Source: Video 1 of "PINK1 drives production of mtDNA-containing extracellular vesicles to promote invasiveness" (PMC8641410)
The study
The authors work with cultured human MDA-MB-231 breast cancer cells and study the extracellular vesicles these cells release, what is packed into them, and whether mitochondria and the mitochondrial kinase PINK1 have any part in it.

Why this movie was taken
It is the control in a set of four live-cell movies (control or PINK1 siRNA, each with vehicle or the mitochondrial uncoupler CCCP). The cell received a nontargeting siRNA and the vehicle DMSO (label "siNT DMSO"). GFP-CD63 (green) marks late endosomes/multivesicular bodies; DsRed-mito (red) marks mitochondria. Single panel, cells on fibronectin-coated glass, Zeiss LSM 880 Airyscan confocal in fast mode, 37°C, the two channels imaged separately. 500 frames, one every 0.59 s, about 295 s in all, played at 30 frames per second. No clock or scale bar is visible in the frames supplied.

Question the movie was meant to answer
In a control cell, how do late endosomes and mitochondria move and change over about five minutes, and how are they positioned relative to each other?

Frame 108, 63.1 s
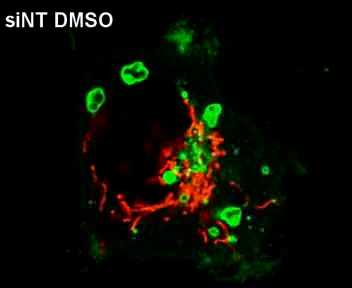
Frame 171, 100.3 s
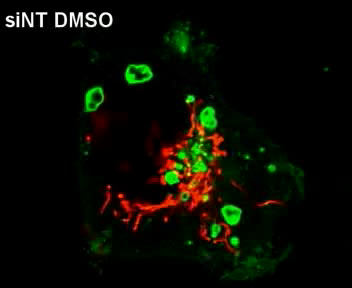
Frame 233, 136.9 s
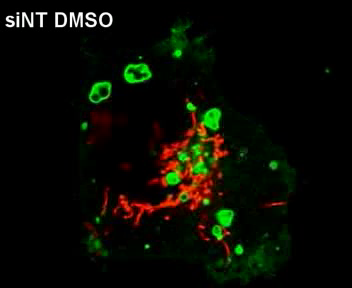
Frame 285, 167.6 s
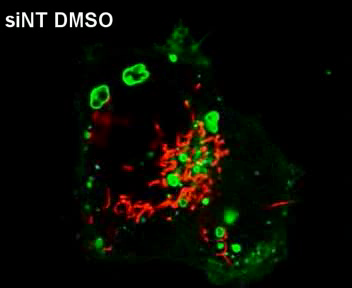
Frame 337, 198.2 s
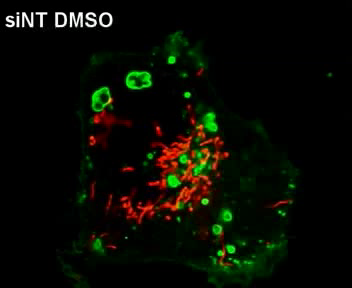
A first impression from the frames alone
A punctum with overlapping CD63 and DsRed-mito signal becomes a CD63-only ring. Seen: at about 58-125 s this spot shows both markers together. By 134-143 s CD63 dominates, and from about 168-176 s it is a small CD63 ring with no clear mitochondrial signal, remaining so to the end. Inference: a small mitochondrial piece may have sat on or in the endosome and then left, been degraded or been quenched, which bears on whether late endosomes take in mitochondrial material. Known: DsRed resists acid and proteases fairly well, so its loss over a minute or two favours separation or focal change over digestion.

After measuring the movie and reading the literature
Yellow endosome turning green: contact or colour blur
One small endosome beside the mitochondria turns from yellow to green in the compressed video, but the single published still we could match shows it already green beside a mitochondrion during the yellow period, so the video gives no good evidence that it held or lost mitochondrial material.

The claim is that a late endosome beside the perinuclear mitochondria held mitochondrial signal and then became a CD63-only ring. It would matter because the paper asks how mitochondrial material reaches extracellular vesicles. It rests on one compartment in one cell.

The colour change is there in the video. The compartment can be tracked throughout; its red-to-green ratio exceeds 0.65 in 93% of frames 37-205 and in none of frames 277-396, with the midpoint at frame 222. Some red returns late.

What the yellow means is much less certain. Fig 5a is a still of this cell, now matched to frame 175 by seven moving dots, all within 2.2 px. It falls in the yellow period, yet the compartment there is green like other CD63 endosomes, with a mitochondrial tip beside it and a faint reddish fleck outside its upper pole. In the video at that moment its upper half is yellow and its lower half greener: the spot had just stepped down and the yellow stayed behind. That is 1 of 1 stills, but only one instant.

A test I had not run went partly against me. If the yellow were just colour carried over between key frames, refreshed frames should lose it. Isolated CD63 dots do lose false colour then (median 0.44 to 0.28), but this spot stays at 0.82 across seven keyframes. Moderate re-encoding of green-only discs also failed to create such yellow; only harsh encoding did. So the video's colour is a mixture I cannot fully divide between colour blur at a real contact and optical overlap with a nearby mitochondrial tip.

Neither requires cargo. Red in the spot sits off-centre, toward the mitochondria. Its loss comes with a fall of about 60% in adjoining mitochondrial red, fading of a CD63-free red dot, and loss of the large neighbouring vesicle from focus. Against a purely passive reading, the spot's red falls before that of the adjoining mass (222 against 241-254) and short-term changes correlate poorly. A departing mitochondrial tip would fit; a departing fragment cannot be excluded.

In the other three movies, 0 of 3 gave a convincing repeat; 3 of 8 flagged losses were inspected. The authors already report contacts of about 70 s and note that perinuclear organelles were hard to distinguish.

Verdict: contact or overlap, with colour exaggerated by the video. Uptake, departure or quenching of mitochondrial material is not supported. Raw channels and z-stacks would decide.

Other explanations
1. Mitochondrial piece on or in the endosome that left or was quenched/degraded: about 5%. For: keyframes stay yellow; the spot's red falls at midpoint 222, before the neighbouring red (241-254); 12-frame changes correlate poorly with neighbours (0.39, and about 0 for the mass). Against: no red inside in the still; off-centre red; spot and yellow separate at f174; partial late return.
2. Photobleaching alone: <1%. Frame-mean red falls gradually by about 30% over the movie; the loss here is local.
3. Two objects swapped: about 1%. One continuous green track, though it steps about 4 px at f173-176.
Ring emergence: green flattens gradually (centre/2 px 213/170 at f125-165, 215/208 at f300-340); focus or swelling, not separated.

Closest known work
PMC8641410 (source, opened): nearest; same cells and probes, transient contacts of about 70 s. It leaves nothing secure as new: only this one spot's colour history is not described. PMC7985376 (opened at passages): mitochondria-lysosome contacts that tether and untether over minutes without degradation, in human neurons with lysosomal markers. PMC5290275 (opened at passages): whole mitochondria inside Rab5 endosomes after FCCP with Parkin, shown by electron tomography; stressed cells and much stronger evidence. PMC7616637 (title/abstract only): lysosomes remove matrix-free inner-membrane vesicles, which matrix DsRed would not report. PMC8009912 (title/abstract only): selective packaging of mitochondrial proteins into EVs.

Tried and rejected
Stale inter-frame colour as the sole cause: rejected by the keyframe test, although it explains part of the look at f174-176. Moderate compression as sole cause: not reproduced. Spot simply mirroring mass intensity: weak. Bleaching and object swap: rejected. First frame match of the still was loose and was replaced by an alignment to stable vesicles. The loss/gain tracker is a crude screen; it recovered this spot (f216-257). Of the two other main-movie sites viewed in a check, one is a flagged loss (f369-381) that looks like a ring coming into focus between tubules; the other was not a flagged event.

